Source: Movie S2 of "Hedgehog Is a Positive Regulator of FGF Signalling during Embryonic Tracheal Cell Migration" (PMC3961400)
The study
The authors use Drosophila melanogaster embryos with altered Hedgehog (Hh) signalling, mainly patched (ptc) mutants, to ask how the migration of tracheal branches is guided. Ptc is the Hh receptor and normally holds the pathway off. The focus is the ganglionic branch (GB), which in wild type grows ventrally towards the ventral nerve cord, led by a tip-cell.

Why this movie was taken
It is the mutant half of a live comparison with a wild-type embryo (Movie S1). A living ptc mutant embryo carries btlGAL4 and UAS-CD8-GFP, so GFP (green) shows tracheal cell shape and cytoplasmic extensions. Single panel, confocal z-stacks with 0.5 µm steps, one every 3 min; the printed clock runs from 00:00 to 04:57 (hours:minutes). No scale bar. The related still figure is a lateral view of the lateral/ventral side, anterior left; the movie's orientation is probably the same but is not stated.

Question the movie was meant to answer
How do GB tip-cells behave in a ptc mutant, in their cell extensions and their movement over time?

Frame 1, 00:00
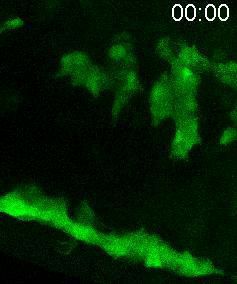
In a fly embryo, tracheal branches lengthen by cell migration without division. Tip-cells sense Branchless/FGF through the receptor Breathless, extend filopodia and lead the cells behind them. In wild type, ganglionic branch (GB) tip-cells head ventrally and enter the nerve cord. Hedgehog, secreted by stripes of posterior-compartment cells in each segment, promotes branchless expression around the branches (PMC4695873), so it can shape their guidance indirectly. Without Ptc, Smoothened is no longer restrained, so the pathway runs even where Hh is absent. Every tissue lacks zygotic Ptc, so a migration defect could arise in the tracheal cells or in the terrain they cross.

CD8-GFP outlines the membranes of btl-expressing cells. The separate clusters in the upper part of the field are tracheal cells, several drawn out ventrally. The longest column, probably a GB, already has a lead cell well ahead of its neighbours, so early outgrowth has occurred despite the mutation. The bright continuous band further ventral is probably the midline cells of the nerve cord, some of whose glia also use Breathless to migrate (PMC3634451). It marks the midline, not the cord's unlabelled edge, where a GB would enter first. The lead cell ends bluntly, with a wide unlabelled gap before the band and no long extension resolved across it. The test is whether tip-cells explore and cross that gap, stall or turn aside.

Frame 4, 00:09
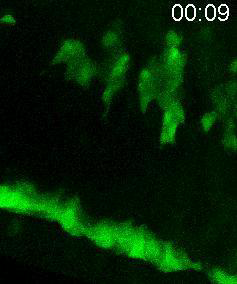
The tip-cells are reshaping and putting out protrusions, but over these nine minutes they gain no clear ground towards the nerve cord. Tracheal cells and the presumed midline band shift together in roughly the same direction, so that displacement is drift or whole-tissue movement, not migration. Measured against the band, the leading GB cell comes no closer.

Its leading part narrows while staying blunt. The cell beside it in the same cluster tapers to a ventral point, and the next column anteriorly ends in a fine ventral process, clearer than at the start. The most anterior cluster instead draws out a point sideways, probably anteriorly, with a faint thread beyond it. The mutant cells can therefore still build protrusions, presumably by actin assembly downstream of Breathless, though not all point ventrally. Whether that reflects poor guidance or normal sampling by cells of another branch cannot be told yet; thinner threads may go unresolved.

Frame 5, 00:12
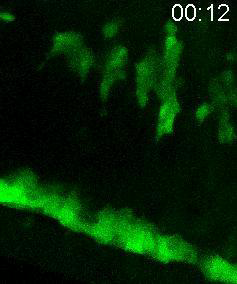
The tip-cells are swapping protrusions within a single three-minute interval, extending some and losing others, while none clearly advances on the midline. Such turnover fits actin-based filopodia that are built and withdrawn quickly as cells sample their surroundings.

The most anterior cluster now carries its sideways extension as a distinct thin thread, and its neighbouring cell, rounded before, tapers to a ventral point. One cluster can thus probe in two directions at once. In the next column the fine ventral process has largely faded, leaving a blunter cell with a faint separate spot beyond it. The process has probably retracted or thinned below detection, though a slip out of the imaged depth is possible. The leading GB cell has sharpened its blunt end into a short ventral point.

Tracheal cells and midline band again shift together, so the gap stays essentially as wide. Protrusive activity persists without Ptc; whether it can be turned into sustained ventral migration remains open.

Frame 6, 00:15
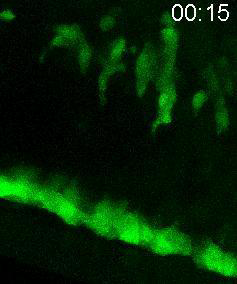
The leading GB cell is now probing with a distinct process while its body stays put. The short ventral point of three minutes ago has become a narrow arm that leaves the blunt front sideways, probably anteriorly, then bends ventrally. Because the cell body shifts only as far as neighbouring tracheal cells and the midline band, the cell has extended membrane but gained little or no ground. Sustained migration would need such an arm to adhere and pull the body after it, which is not seen yet.

In the column two anterior, the tip-cell again shows a continuous ventral process, reaching about where the separate spot lay, allowing for the shared drift. This corrects my earlier reading: the process had probably thinned below detection rather than retracted. The most anterior cluster's thread is similar, now mostly a faint distal bead. The posterior column's end also tapers ventrally, so ventral probing is widespread without Ptc; the anterior bend of one arm is not yet evidence of misguidance.

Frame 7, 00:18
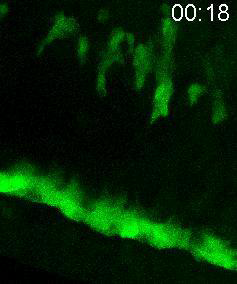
The tip-cells are turning thin probes into broader arms, but this has not yet become forward migration. In the leading GB cell, the bent process has widened at its base and straightened into a short ventral-anterior prong, leaving a forked front beside the original blunt end. Both prongs shift only as far as the midline band does, so the gap to the presumed nerve cord is unchanged.

The most anterior cluster does the same more strikingly: its thread and distal bead are now a continuous tapering arm, while the tip only follows the shared drift. Cytoplasm and membrane have probably moved into a probe that held its place, perhaps by adhesion, although a change in imaged depth could contribute. Its ventral-pointing neighbour now looks detached, though a dim link may persist. The next column's process has also thickened, whereas the most posterior cell has blunted. Mutant cells can therefore stabilise some protrusions, ventral and oblique alike.

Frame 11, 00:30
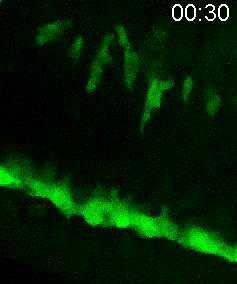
The leading GB cell now gains ground towards the presumed nerve cord, but only with its arm. After allowing for the shared drift, the arm's tip closes roughly a fifth of the gap, mostly in the first six minutes. The blunt prong beside it merges into the shoulder, leaving one tapering ventral arm, while the cell body barely advances. The cell has probably settled on one protrusion but is not yet pulling its body forward. The anterior bend has thus become a mainly ventral course, which argues against a complete loss of direction without Ptc.

The same cell also extends a short arm posteriorly from its rear, and its dorsal connection fades. The stalk may be thinning or leaving the imaged depth, so detachment is not established.

In the next two columns anteriorly, tips gain a little, and one slender process fills out. The most anterior cluster instead compacts, its long arm absorbed without tip advance. The midline cells are protrusive too: several short spikes stand along the dorsal side of their band, some sharpening towards 00:30, so membrane dynamics there do not depend on Ptc either.

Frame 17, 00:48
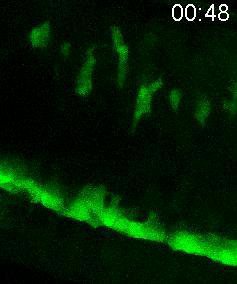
The leading GB cell is failing to convert its ventral arm into migration. The arm thins to a faint, beaded end, shortens and briefly looks forked around 00:45, then tapers to a point again at 00:48. After allowing for drift, its tip is no nearer the midline band and may have lost a little of its earlier gain. Its opposite arm, by contrast, lengthens dorsally and posteriorly. The cell is therefore stretched between two protrusions, perhaps with weak ventral traction or competing cues, though its rear arm could be a thinned link to the branch.

The column two anterior replaces its taper with a broad, blunt end, and the most anterior cluster rounds up. The small cell between them shrinks, perhaps leaving the imaged depth.

The presumed midline cells reshape most: separate dorsal projections merge into a broad lobe, suggesting cells are rearranging there. This could be midline glial movement; whether losing Ptc disturbs it cannot be told here.

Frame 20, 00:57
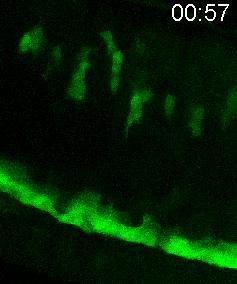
The leading GB cell is pulling in its rear arm while keeping its ventral one, so it looks less stretched between two directions. The rear arm shortens to a stub, mostly within the first six minutes. That fits a retractable protrusion better than a taut link to the branch, though a dim link may persist. The ventral arm briefly splits into two prongs at 00:54, then one remains as a thin spike. After drift is allowed for, its tip gains at most a trace, so the cell is resampling rather than migrating.

Further posteriorly, a tracheal cell elongates ventrally and gains slightly more than the drift, ending bluntly. The small cell in the anterior part of the row now carries a faint, beaded ventral-anterior thread, so its earlier shrinkage was probably not loss of the cell. The column just anterior to the leading cell narrows between brighter segments, perhaps at cell boundaries.

The midline lobe persists between two narrow bridges in the band that were already there before this interval. The midline cells therefore seem to sit in blocks joined by thin links, rather than pulling apart now.

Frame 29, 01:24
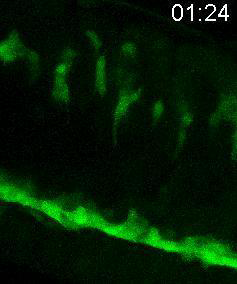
Ventral outgrowth without Ptc is now strongest in the posterior cell that had begun to elongate. From about 01:06 its blunt end draws into a tapering process, longest by 01:18, whose tip closes roughly a quarter of the gap to the presumed nerve cord after drift. Its brighter proximal part stays behind, so the cell is stretching more than translocating.

The leading GB cell retracts most of its ventral arm by 01:06, regrows it in the same direction within six minutes, then ends slightly nearer the midline band. Repeated ventral regrowth suggests it still reads a ventral cue, perhaps Branchless, but cannot yet haul its body after the arm. Its rear stub lengthens again by 01:24, restoring the two-way stretch. The column two anterior sends out a fine ventral process around 01:12 and loses it by 01:24.

The presumed midline lobe flattens mainly after 01:12 and the narrow bridge beside it thickens, consistent with cells settling back along the midline, although cells leaving the imaged depth could contribute.

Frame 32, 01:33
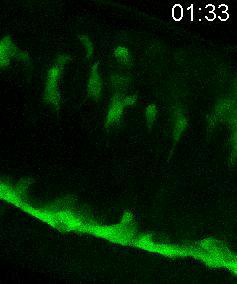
The leading GB cell gives up its ventral arm again without having moved its body along it. The arm is still long at 01:27, then reduced by 01:30 to a short point with a faint distal trace, and the cell body becomes broader. Its rear arm persists, shorter and thicker. The body gains little beyond the shared drift, so the cell probably recovered membrane from a probe that never got enough traction, although part of the thread may have thinned below detection.

The posterior cell does better: its separate bright segments merge into one wedge-shaped body over a fine ventral process. The tip only keeps pace with the drift, but cell material has probably shifted into the base of the process, a possible first step towards translocation.

The column two anterior sends out a long, thin ventral filament by 01:27, which mostly shortens by 01:33. Mutant cells thus keep sampling ventrally.

A presumed midline projection condenses into a distinct knob and another emerges more anteriorly, weakening my earlier idea that these cells were settling back.

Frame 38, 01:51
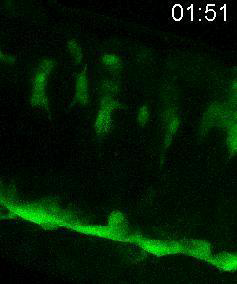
The leading GB cell's body now edges towards the presumed nerve cord, instead of only its probes. After drift, its front closes roughly a tenth of the gap. More dorsal tracheal cells shift ventrally by a similar amount, so tissue movement, perhaps a shape change of the whole flank, may be carrying it. Its front stays broad, with only a faint, beaded ventral thread coming and going beyond it, while its rear arm thins to a fine spike. No strong arm is visibly pulling this body.

The posterior cell keeps its ventral process throughout. Cell material appears in separate segments along it and the tip gains slightly, which suggests the process is more stable than the leader's. Both columns anterior to the leader carry fine processes from the corners of broad bases, so sampling continues without Ptc.

The presumed midline knob dims and flattens by 01:42, then returns by 01:51 as a round body on the band. That may be a cell rounding up or moving back into the imaged depth. From 01:42 a faint, rounded body with a hollow-looking centre also shows just ventral to the band, between the midline and the body surface. It could be a macrophage, since macrophages travel along this surface of the nerve cord in other embryos (PMC7428013).

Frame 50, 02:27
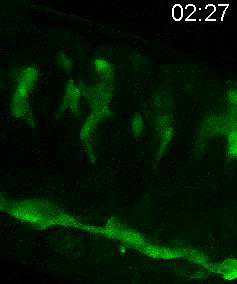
The leading GB cell rebuilds its ventral arm, this time along a path it had already probed. A faint, beaded thread is present by 01:57; between 02:15 and 02:21 it becomes a continuous arm, while its tip gains little beyond the shared drift. Membrane and cytoplasm have probably filled a thread that stayed anchored. The cell body narrows and leans anteriorly, but its front only keeps pace with the drift. A labelled stalk now runs from it to the dorsal cells, weakening my earlier suspicion of detachment; still being tethered to its branch may limit its advance.

The posterior cell's process shortens and regrows without lasting gain, and the columns anterior to the leader keep ventral processes.

The midline band thins and loses about a third of its brightness, most steeply between 02:03 and 02:21, while the tracheal cells stay as bright. Simple bleaching would not explain that; midline cells may be dying, spreading, lowering expression or leaving the imaged depth. More rounded, vesicle-filled bodies gather beneath the band, with bright globules from about 02:03. One group travels posteriorly, against the tissue drift. They are probably macrophages carrying engulfed GFP-positive debris, which would imply some midline cell death. The midline knob flattens after 02:15.

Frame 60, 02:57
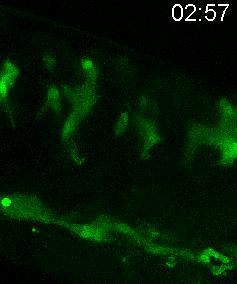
The leading GB cell now holds its ventral arm for the whole half hour, far longer than its earlier probes, yet gains almost nothing on the nerve cord. The arm broadens from about 02:36, so material has probably moved into it, but its tip only keeps pace with the drift, and by 02:48 its end hooks posteriorly. A stable protrusion is therefore not enough for advance here; the arm may lack traction, the labelled stalk may hold the cell back, or the tip may be resampling direction.

The posterior cell loses ground: its process shortens after 02:36 as a posterior corner widens, which weakens my earlier view that this process was the more stable one. The columns anterior to the leader keep fine ventral processes.

Speckled or ring-shaped bodies now appear briefly dorsal to the midline band too, and labelled material surrounds dark spaces at its posterior end. Wandering macrophages handling debris would fit, though vacuolating midline cells could look similar.

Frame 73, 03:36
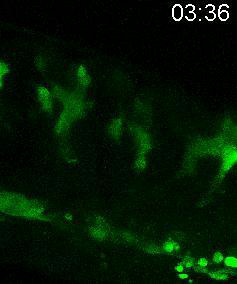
The strongest ventral outgrowth now comes from the cluster at the posterior edge, while the leading GB cell stays stalled. The edge cluster sharpens by 03:09 and sends out a slender ventral, slightly anterior process, which lengthens most from 03:30 to 03:36. Its tip has then closed roughly two-fifths of the gap to the midline band, but the cell body remains behind.

The leader's arm thins by 03:18 to a faint thread whose small, sideways foot persists near its earlier position. The cell body compacts rather than following, so membrane has probably drained back from a tip that is still anchored. The posterior cell loses its side corner, straightens and ends in a rounded ventral tip, regaining a little ground.

The posterior midline breaks into bright globules that rearrange within minutes, which favours macrophages carrying GFP-positive debris over static vacuolating cells. Similar globule clusters line the midline of the wild-type embryo, so this need not reflect loss of Ptc. Elsewhere the band stays about as bright where cells remain, but its links grow fainter, leaving separate swellings, through cell loss, regrouping or a depth change.

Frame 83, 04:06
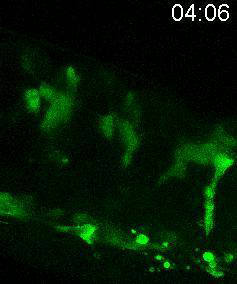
The edge cluster is now achieving what the leading GB cell has not: a ventral process that keeps advancing and fills with cell material. Its tip moves steadily towards the midline band, roughly halving the remaining gap. The process starts faint, then thickens along its length after 03:51. By 04:06 its distal part is broader and brighter than the neck linking it to the cluster, so a tip-cell body has probably begun translocating into it, although no nuclear marker confirms this. The process also swings from ventral-anterior to almost straight ventral. Directed outgrowth is therefore still possible without Ptc, though unevenly between branches. The same cluster's second, oblique arm gains only slightly.

The posterior cell shoots out a fine ventral filament around 03:51, spanning about half its gap, and loses it by 03:57. The leader's thread fades, leaving a persistent distal spot.

Bright globules still rearrange along the midline, and one angular body there extends a thin anterior process by 04:06; it could be a midline cell or a macrophage.

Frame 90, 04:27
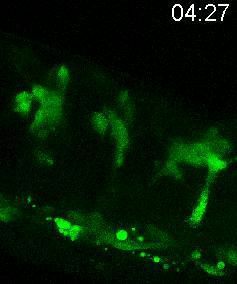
The edge cluster's leading process has stopped advancing and is reorganising its front. It gains slightly on the midline band up to about 04:18 while bending anteriorly, then pulls back within six minutes, ending farther from the band than at 04:06. The tip changes from a taper to a broad, frayed front with short whiskers, probably filopodia resampling. Meanwhile the neck thins and the bright distal part compacts, consistent with a tip-cell body settling within the process, still tethered to the cluster. So the steady advance I described earlier did not last. The anterior bend could be steering, but ventral globules also shift anteriorly somewhat more than the tracheal clusters, so moving tissue may drag the tip.

The same cluster's oblique arm forks and fades. The leader's distal spot also slips anteriorly relative to its cell body, as if held by ventral tissue, while the posterior cell shows no clear gain.

The angular midline body loses its thin process by 04:18 and becomes lobed, with small beads ahead of it: either a phagocyte changing shape or a cell fragmenting.

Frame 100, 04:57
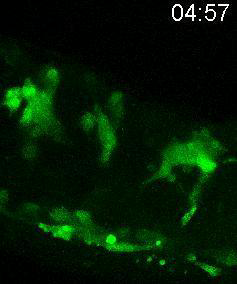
By the end of the movie, no visible tip-cell has reached the labelled midline cells, and only the edge cluster's comes close. In the wild-type movie GB tips also stop short of these cells, so the edge process may already be at or inside the unlabelled nerve cord; the leader and posterior cell remain far behind. The edge process keeps its ventral hold but only matches the shared anterior drift. Its frayed front resolves into a single point as the bright distal part slims, especially after 04:42, and dims nearer the neck. That weakens my idea of a tip-cell body settling there. The cluster keeps sampling: its oblique arm sharpens, from about 04:39 a fine thread runs from that arm towards the ventral process, and another persists posteriorly from its brightest corner.

The leader's distal spot disappears by 04:42, leaving only a dim patch, so its last anchored trace is probably lost, and its column gathers into a broad, lobed mass. The posterior cell ends blunt, without net gain. Without Ptc, these cells probe repeatedly, often ventrally, but rarely convert extension into migration; this movie cannot separate a tracheal defect from altered terrain.

At the midline, a bright oval cell separates from the lobed body and travels anteriorly, far faster than the drift, towards the edge of view by 04:42. This favours a macrophage carrying GFP-positive debris; the beaded remainder stays behind.

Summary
Tracheal branches extend as tip-cells sense Branchless/FGF through Breathless, protrude, grip and pull the cells behind them. Without Ptc, Hh signalling is derepressed in Hh-responsive tissues, and Hh signalling can induce branchless around the branches (PMC4695873), so the cue itself may be misplaced. CD8-GFP shows protrusion continuing here, while net migration is poor in most branches.

At 00:00 the leading GB cell had already grown out. Between 00:12 and 00:30 it turned a thin probe into a ventral arm, then retracted and regrew that arm (00:48–01:33). It rebuilt the arm by 02:21 and held it through 02:57. Its tip then stood about a third closer to the midline band than at the start, but neighbouring tracheal cells had shifted by a similar amount, so little of this was its own migration. The arm thinned by 03:18, and its last distal spot was gone by 04:42. A more posterior cell stretched ventrally by 01:18 but ended blunt. The edge cluster's process advanced furthest (03:30–04:18), then pulled back slightly.

The presumed midline cells, a btl-expressing landmark, thinned and dimmed mainly between about 01:30 and 02:30, while the tracheal cells kept their brightness. Globules appeared beside them from 02:03 and became abundant from about 03:00.

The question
The movie answers this partly. GB tip-cells in this ptc mutant stay protrusive, extending, forking and withdrawing processes within minutes. Many probes point ventrally, but some run obliquely, sideways or rearward (00:18, 01:24), so direction is unsteady rather than lost. Extension seldom moves the cell body: the leader's arm at 02:57 persisted without advance. In the wild-type embryo of Movie S1, by contrast, each GB in view extends steadily, closes over half its gap to the midline cells and fills with cell bodies behind the tip. The difference is therefore less in making extensions than in following them. The edge cluster is the exception: its tip ends about as near the midline as wild-type tips do, so substantial ventral outgrowth remains possible.

One embryo per genotype, no scale bar, drift, cells leaving the imaged depth and uncertain branch identities and stage matching limit this. The nerve cord's edge is unlabelled, so entry cannot be judged, and the movie cannot separate a tracheal defect from altered surrounding tissue.

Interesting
1. The leader's distal foot outlasted its thinning arm (03:18–04:27), so adhesion and body translocation may be uncoupled. I am moderately sure of the persistence, less of anchorage. Imaging tracheal F-actin, myosin and integrin, with tissue-specific ptc rescue, would test this and where Ptc is needed.

2. Neighbouring branches differed: the edge cluster's process advanced late while the leader stalled. Local Branchless, substrate or developmental timing could explain this. The difference is clear, the cause a guess. Mapping bnl and engrailed stripes against GB outgrowth in many embryos would help.

3. The midline label differs from Movie S1: a thick continuous band here, sparse separate cells there at the start. That could be a depth or stage difference, but Hh patterns midline glia and ptc mutants have strong nerve cord defects (PMC4695873), so the target tissue may be altered too. Moving globules, however, occur in both embryos, so macrophages clearing midline debris would not by themselves mark loss of Ptc. I am moderately sure of macrophages, less of death. Midline-lineage, macrophage and cleaved-caspase markers in both genotypes would test this.

